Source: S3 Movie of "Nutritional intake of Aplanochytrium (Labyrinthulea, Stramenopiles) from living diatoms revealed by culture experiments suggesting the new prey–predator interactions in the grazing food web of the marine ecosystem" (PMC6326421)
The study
The authors grow labyrinthuleans, marine single-celled heterotrophs, together with diatoms in two-membered cultures to find out where labyrinthuleans get their nutrients. Labyrinthuleans make an ectoplasmic net, a system of fine threads extending from the cell.

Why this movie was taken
It is part of the basic description of Aplanochytrium sp. (strain SEK 717) kept with the living diatom Skeletonema (NIES 324, marinoi-dohrnii complex). The two-membered cultures use f/2 medium, an inorganic algal medium. Imaging is transmitted-light DIC in colour, with no fluorescent marker; the colours are those of the cells. Vegetative Aplanochytrium cells are spherical, 5–10 µm across; living Skeletonema cells are yellow. Single panel, 124 frames covering 6 h 9 min, so about 3 min per frame if evenly spaced (interval worked out, not stated). No clock or labels are printed; the black bar is 10 µm. Four stills of the paper's Fig 3 come from this movie.

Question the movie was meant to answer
How do Aplanochytrium cells and their ectoplasmic nets interact with nearby Skeletonema cells, and does the appearance of either change over time?

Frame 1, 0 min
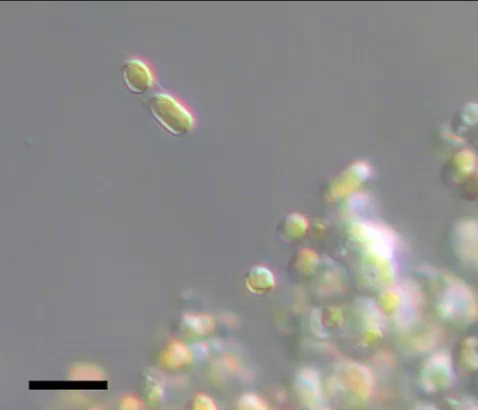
Two partners share this culture: Skeletonema, a photosynthetic diatom in a silica shell, and Aplanochytrium, a heterotroph without plastids. Because f/2 is an inorganic algal medium, the heterotroph's organic carbon must ultimately come from the diatoms, whether from living cells, their exudates, or dead material and any bacteria living on it. In labyrinthuleans generally, the ectoplasmic net is a wall-less, membrane-bound extension of the cell produced at the bothrosome (PMC12221091); it attaches to surfaces, delivers digestive enzymes and takes up the products. The movie tests whether these threads engage living diatoms, and whether either partner then changes.

At the start, two Skeletonema cells lie apart from the main aggregate, still linked end to end by the fine silica processes that hold sister cells in a chain. Their golden-yellow contents, filled by fucoxanthin-bearing plastids, fit living, apparently intact cells. The nearby aggregate mixes yellow cells with paler, rounded ones, probably Aplanochytrium, though many are out of focus. The sphere at its edge is about 4 µm wide and partly yellow, so it could be a small Aplanochytrium cell or a diatom seen end-on. Two very faint threads already seem to leave the outer end of the pair, away from the aggregate, so a net may have reached it before filming began. No thread is resolved between the pair and the aggregate, but one this thin could escape detection.

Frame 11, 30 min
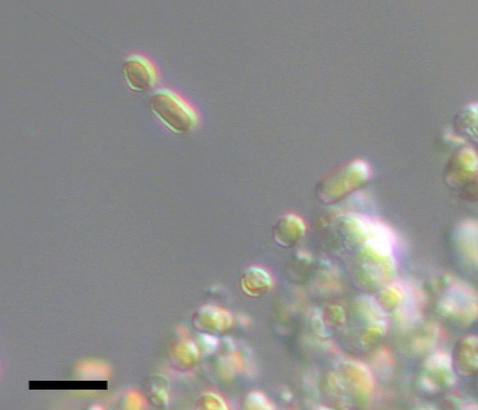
The isolated Skeletonema pair is probably already held by an ectoplasmic net. Two fine, slightly diverging threads run from the outer end of the pair away from the aggregate for more than 15 µm and leave the field. They were barely detectable at 0 min and strengthen up to 12–30 min while focus shifts, so this is not evidence of growth. Their length and their angle to the chain axis fit net rather than silica processes. A wider recording of the same field by the authors shows the thread ending at a small, separate cell cluster just outside this view, so a second Aplanochytrium group is the likely parent.

Both diatoms stay linked, keep their outlines and retain pigmented plastids; the browner tone comes with the focus change. Probable contact has therefore caused no obvious damage within half an hour.

In the aggregate, one defocused pigmented cell loses its pigment between 3 and 6 min, and a small pale granular body is left in its place while its neighbours stay unchanged. That fits an abrupt rupture better than displacement. The small edge sphere shows a curved peripheral yellow body resembling a plastid more clearly, favouring a diatom seen end-on.

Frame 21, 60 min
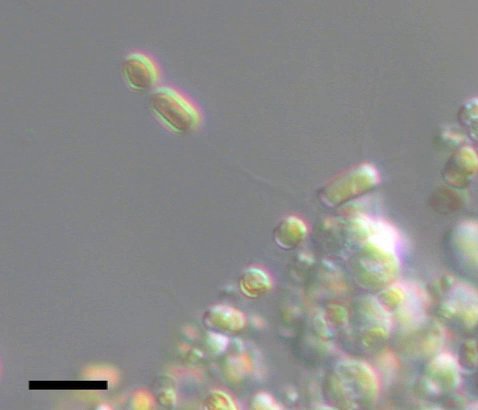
An ectoplasmic net now probably links the aggregate to the isolated Skeletonema pair, and it is branched. Fine threads, faint at first and recognisable by about 45 min, leave the pair's inner end and part midway: one spans some 15 µm to the aggregate edge near the rod-shaped diatom, the other curves to a second, intact edge sphere. They bend, more like flexible net strands than stiff silica processes. Their source is hidden, though the large, pale, granular cells behind that edge are candidates. No advancing tip is seen, so extension and strands entering focus remain alternatives. The outer threads fade by about 36–39 min just as the inner ones appear, which a change in focal depth could explain as well as retraction and growth.

The pair is not drawn inward and both cells keep their pigment, so any contact shows neither pulling nor visible digestion yet. Within the aggregate, a yellow cell collapses between 33 and 36 min, leaving small pigmented fragments where it stood, another probable rupture. An oval pigmented cell shifts by about 1.3 µm, suggesting the cells there are loosely held or being moved by unseen neighbours.

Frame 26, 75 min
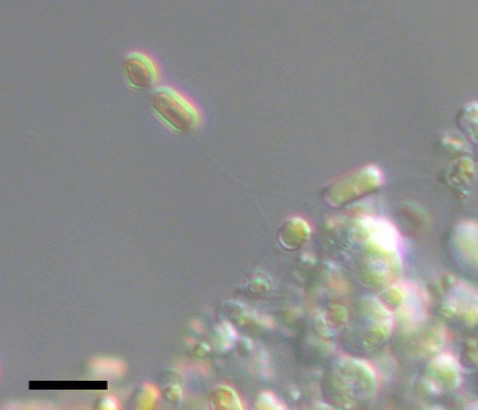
Pigmented cells in the aggregate, probably Skeletonema, are now breaking down, each within one 3-minute step. A round cell with a curved plastid at the aggregate edge is intact at 63 min and already a dull remnant at 66. The oval cell below it, a defocused pigmented patch beneath that, and a cell near the field's margin are all intact at 72 min and lost or granular by 75. Losing outline and pigment in place while neighbours stay sharp fits membrane rupture better than defocus. Three losses in the same step, in different parts of the aggregate, could be chance or a shared trigger. Net-delivered enzymes could be responsible, but no strand is resolved on these cells, so bacteria or stress remain possible.

The isolated pair stays intact, so any net contact has not been rapidly lethal. By 75 min the branch leading to the intact edge sphere is more conspicuous than the one to the rod, so the net is rearranging or shifting in focus. A brown, defocused cell drifts about 4.5 µm toward the aggregate's pale cells, perhaps pulled by unseen net: in a companion recording of the same cultures, net strands reel diatom cells some 40 µm toward an aggregate.

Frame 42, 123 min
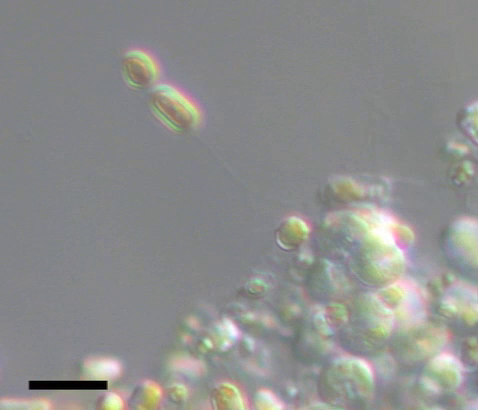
The rod-shaped diatom at the top of the aggregate now breaks down, and this time probable net strands can be seen on the victim. Two fine lines join its outer end to the large pale cells, probably Aplanochytrium, and a fainter strand runs sideways to a granular cell. The lines were present by about 60 min, yet the diatom stays smooth and pigmented until 111. Its inner half is disrupted at 114, and by 117 the pigment is a clump beside a clear, ragged region, so collapse takes about 6 min. Contact may therefore precede a delayed loss of membrane integrity, but it does not prove that net enzymes killed the cell.

The drifting diatom reaches the pale cells by about 84–90 min and stays there, consistent with net pulling or simple adhesion. It turns yellow as it comes into focus, so its earlier brown tone was optical. Another blurred pigmented patch vanishes between 102 and 105 min; a loss this abrupt suggests rupture, though the cell was out of focus.

The isolated pair remains intact. Its thread points variously toward the sphere or the rod, suggesting a flexible, branched net.

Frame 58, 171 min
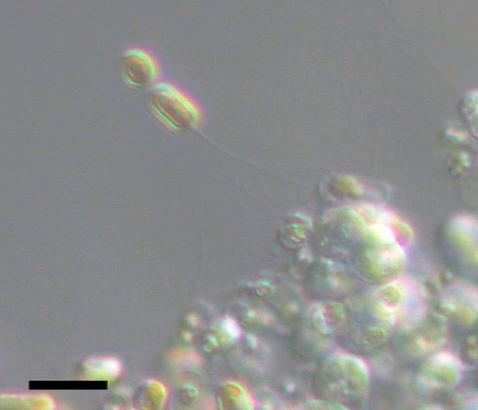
The net now shows itself as a branched, mobile system, while diatoms at the aggregate edge keep dying. From about 130 min, the isolated pair's inner end carries several fine strands that fan out, some toward the broken rod and others toward the edge sphere. Another long strand sweeps sideways toward the aggregate, roughly 10–12 µm between 147 and 171 min. A further strand, clear from about 129 to 165 min, runs from the broken rod more than 20 µm across open medium and out of the field, so the net also reaches well away from the pair. Such bending and lateral movement fits flexible ectoplasmic net, not rigid silica, though drift could contribute.

The edge sphere, probably a diatom seen end-on, stays smooth and pigmented through 165 min but is a ragged granular remnant at 168. Strands had pointed to it since about 48 min, so if they touched it, membrane failure came late and abruptly, as in the rod. A yellow cell near the field's lower margin is similarly lost between 144 and 147 min.

The rod's pigment clump persists inside its clear shell, so rupture is much faster than any removal of its contents. The pair remains intact despite the strands, and the pale cells show no obvious growth.

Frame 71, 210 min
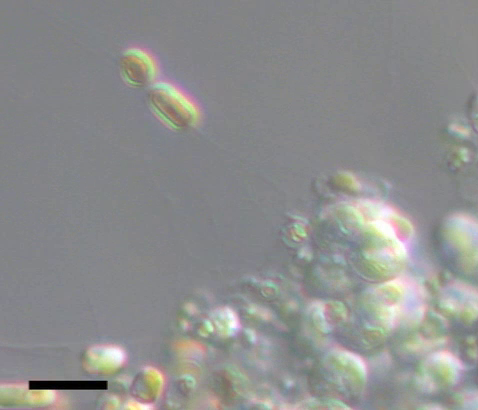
Diatoms along the aggregate margin keep dying abruptly. A pigmented cell near the field's lower margin, probably Skeletonema, is smooth and bright through 201 min but dull and granular by 204, leaving a brownish-green remnant. No strand is resolved on it, so this loss adds to the timing pattern but not to the evidence that net contact kills. In the same step a nearby yellow cell jumps about 1.5 µm and the bright oval beyond it about 0.6 µm, while the rest of the aggregate and the isolated pair stay put. This local recoil suggests that the neighbours were mechanically coupled, by net or by direct adhesion, rather than that the whole aggregate tightened.

The net remains mobile. Several strands fan from the pair's inner end at 177–183 min, and a wavy one bends freely at 192, but most are barely visible by 210. The threads at the pair's outer end return faintly from about 186–195 min, so a focus change could explain the apparent loss as well as retraction could. By 210 another strand runs from outside the field to the bright oval.

The pair keeps its outline and pigment despite these probable contacts. The broken rod still holds its pigment clump, so any clearing of the remains is slow.

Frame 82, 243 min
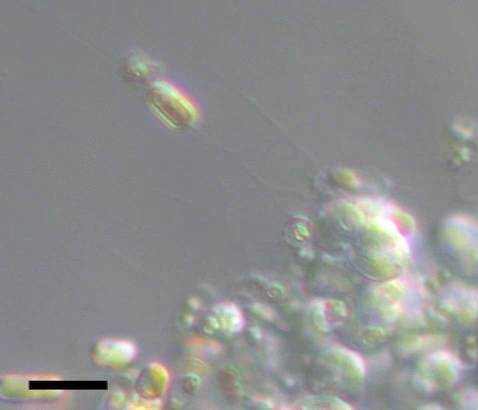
The net-associated killing, if that is what it is, now reaches the isolated pair. The outer Skeletonema cell is smooth and pigmented at 213 min but a shrunken, pale granular remnant at 216, so it probably lost membrane integrity within 3 min. It dies well away from the aggregate, which makes crowding a less likely cause and net action more plausible, though intrinsic death or bacteria remain possible. Two parallel threads run from it out of the field. They were already faint at 207–213, so lysis did not create them, but they stand out nearly twice as strongly at 216–219, then weaken. Here thickening, tension or leaked material coincides with rupture instead of clearly preceding it.

The inner sister stays intact through 243 min, although it carried the conspicuous strands toward the aggregate. Both sisters have probable contacts, at opposite ends and leading to different cell groups, yet they fail separately, so duration of visible contact alone does not set the time of death. The remnant barely changes after 216, again separating fast rupture from slow clearing.

Strands still span the gap to the aggregate, and another reaches the broken rod's region at 243. A bright oval cell near the lower margin creeps about 1.5 µm toward the aggregate, possibly under net tension.

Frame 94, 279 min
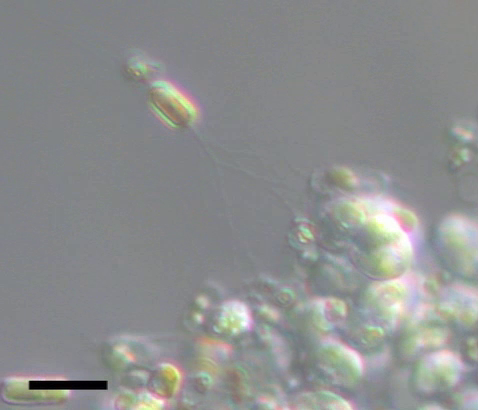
Another diatom probably ruptures, and this one had been creeping toward the aggregate. The bright oval cell near the lower margin moves about 1 µm inward and is still smooth at 270 min, but by 273 only a shrunken pigment clump remains beside a clear, ragged region. As in the rod, the contents collapse at once while debris stays. A strand from outside the field had reached this cell earlier, but the faint lines linking it to the aggregate are resolved only after rupture, so those could be net or diatom processes. The nearby yellow cell shifts about 1.5 µm the same way and stays intact.

The net on the surviving inner sister shows its branching most clearly here: from its inner end, strands fork toward the broken rod, the dead edge sphere and the lower aggregate. One network thus probably spans living and dead diatoms, which would suit feeding on remains as well as attack. This sister keeps its pigment despite hours of probable contact, so contact alone is not quickly lethal.

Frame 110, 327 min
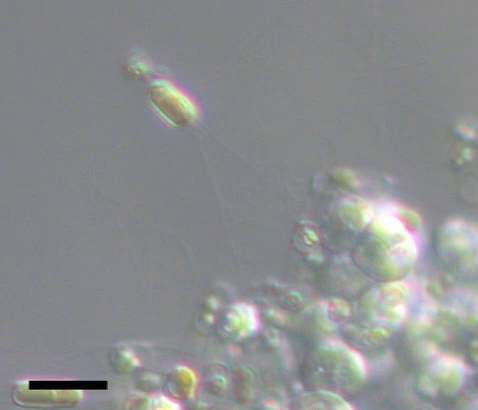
The aggregate is tightening while the isolated Skeletonema stays in place, which fits tension in an attached net. The intact rod and yellow cell near the lower margin move inward by roughly 2 µm, and the dead edge sphere shifts only about 0.7 µm. This graded movement argues against simple stage drift, though passive settling could contribute. The net itself stays mobile: strands from the diatom's inner end change prominence and angle, and separate faint, curved strands cross the open medium from about 285 min onward.

A blurred, orange-pigmented cell in the lower aggregate keeps its pigment through 300 min and has lost it by 303, leaving a small reddish, granular clump. A loss within one 3-minute step matches the other ruptures, although it was out of focus, so displacement cannot be excluded.
The isolated survivor keeps its outline and pigment despite the strands.

A large pale cell, probably Aplanochytrium, looks rounder, with clearer boundaries across it from about 303 min, and a second pale cell just below it begins to resolve into rounded units by about 321. These could be early division planes, but overlapping cells or a focus change could look the same.

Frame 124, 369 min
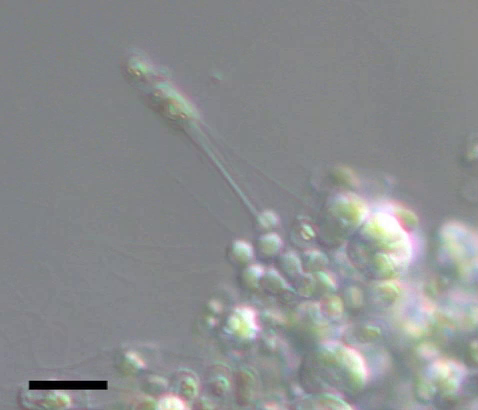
Aplanochytrium now appears to release daughter cells as the last isolated Skeletonema dies. The first pale bodies show at the aggregate edge at 363 min, four or five clear spheres at 366, and about nine at 369, each roughly 3 µm wide. A compartmented pale cell behind them loses much of its bulk after 357 min, making it a plausible source. A companion recording from the same study, labelled as aplanospore formation, shows a partitioned cell shedding similar spheres that move along net threads, so these are probably aplanospores, though migration from another depth is possible. The neighbouring large pale cell keeps its partitions, which strengthens the division reading.

The net strand to the isolated diatom straightens from about 345 min and keeps gaining contrast until 360–369, while the diatom stays smooth and pigmented through 366. By 369 the diatom has collapsed to granules. Between these frames the leading edge of the spheres advances about 4 µm toward it, and the foremost sphere sits at the strand's near end. Reinforced net contact thus precedes rupture by some 20 min, but enzyme delivery remains inferred.

The yellow cell near the lower margin ruptures between 330 and 333 min and the nearby rod between 357 and 360, neither with comparable visible strand thickening.

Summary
Skeletonema fixes carbon by photosynthesis. Aplanochytrium is a heterotroph living in inorganic medium, so its organic carbon must come, directly or indirectly, from the diatoms. Faint threads already left the outer end of an isolated diatom pair at 0 min, leading out of the field. By 45–51 min a branched net also spanned about 15 µm of open medium from its inner end to the aggregate, and from about 130 min several flexible strands were visible. About 17 pigmented cells stayed smooth or pigmented and then collapsed, nearly all within a single 3-minute step: single cells at 3–6, 33–36 and 63–66 min, three together at 72–75, an edge sphere at 165–168 and the outer member of the pair at 213–216. The upper rod took about 6 min (111–117). The inner sister lasted until 366–369 min, after its strand had straightened and thickened from about 345. Pigmented debris remained in place for hours, so rupture is much faster than clearing. Some large pale cells, probably Aplanochytrium, became partitioned from about 303 min, and about nine pale spheres, probably aplanospores, appeared between 363 and 369 min. Feeding is a plausible link between diatom death and reproduction, but nutrient transfer was not seen.

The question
The movie answers this partly. Probable net strands reach living diatoms, persist for hours and move or rearrange (75, 171, 279 min). The diatoms' appearance clearly changes: golden, smooth cells become granular remnants (compare 0 and 279 min with 369). Aplanochytrium probably changes too, by partitioning and releasing small spheres (369 min). That the net causes death is suggested, not shown. Both isolated sisters had visible strands before rupture, the outer one from a separate cell cluster that the authors' wider recording of this field shows just outside the view, but several victims had no resolved strand. Related work reports that algae the nets do not adhere to are not preyed on, and that aplanochytrids increase as Skeletonema declines (PMC13685785). Without a net marker, diatoms cultured alone or a viability dye, bacteria, stress and ageing remain possible here. Digestion and uptake are not visible.

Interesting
1. Delayed, all-or-none rupture. The inner sister survived about five hours of probable contact, then collapsed within 3 min. Damage may build to a membrane threshold, or attack may start late. The timing is well supported, the mechanism is not. A membrane-impermeant dye and chlorophyll fluorescence, with unfed and diatom-only controls, would separate the two.

2. Strand reinforcement around death. The inner sister's strand gained contrast for some 20 min while the diatom was still intact; the outer sister's threads brightened only as it ruptured. Strands may bundle, come under tension or carry more material. In the companion recording of aplanospore formation one diatom collapses after its strand thickens, but another strand thickens and draws a sphere to a diatom that stays intact, so thickening is not sufficient. A membrane dye, faster z-stacks and laser cutting of the strand would test it.

3. Sphere release beside the net. The spheres' front advances about 4 µm between 366 and 369 min, and the foremost sits at the strand's end, so spores might use the net as a track toward prey. The wider recording of this field continues past 369 min and shows spheres moving on toward the dead diatom within minutes, which supports this. Tracking labelled cells at intervals of seconds would show whether they glide on the strand itself.

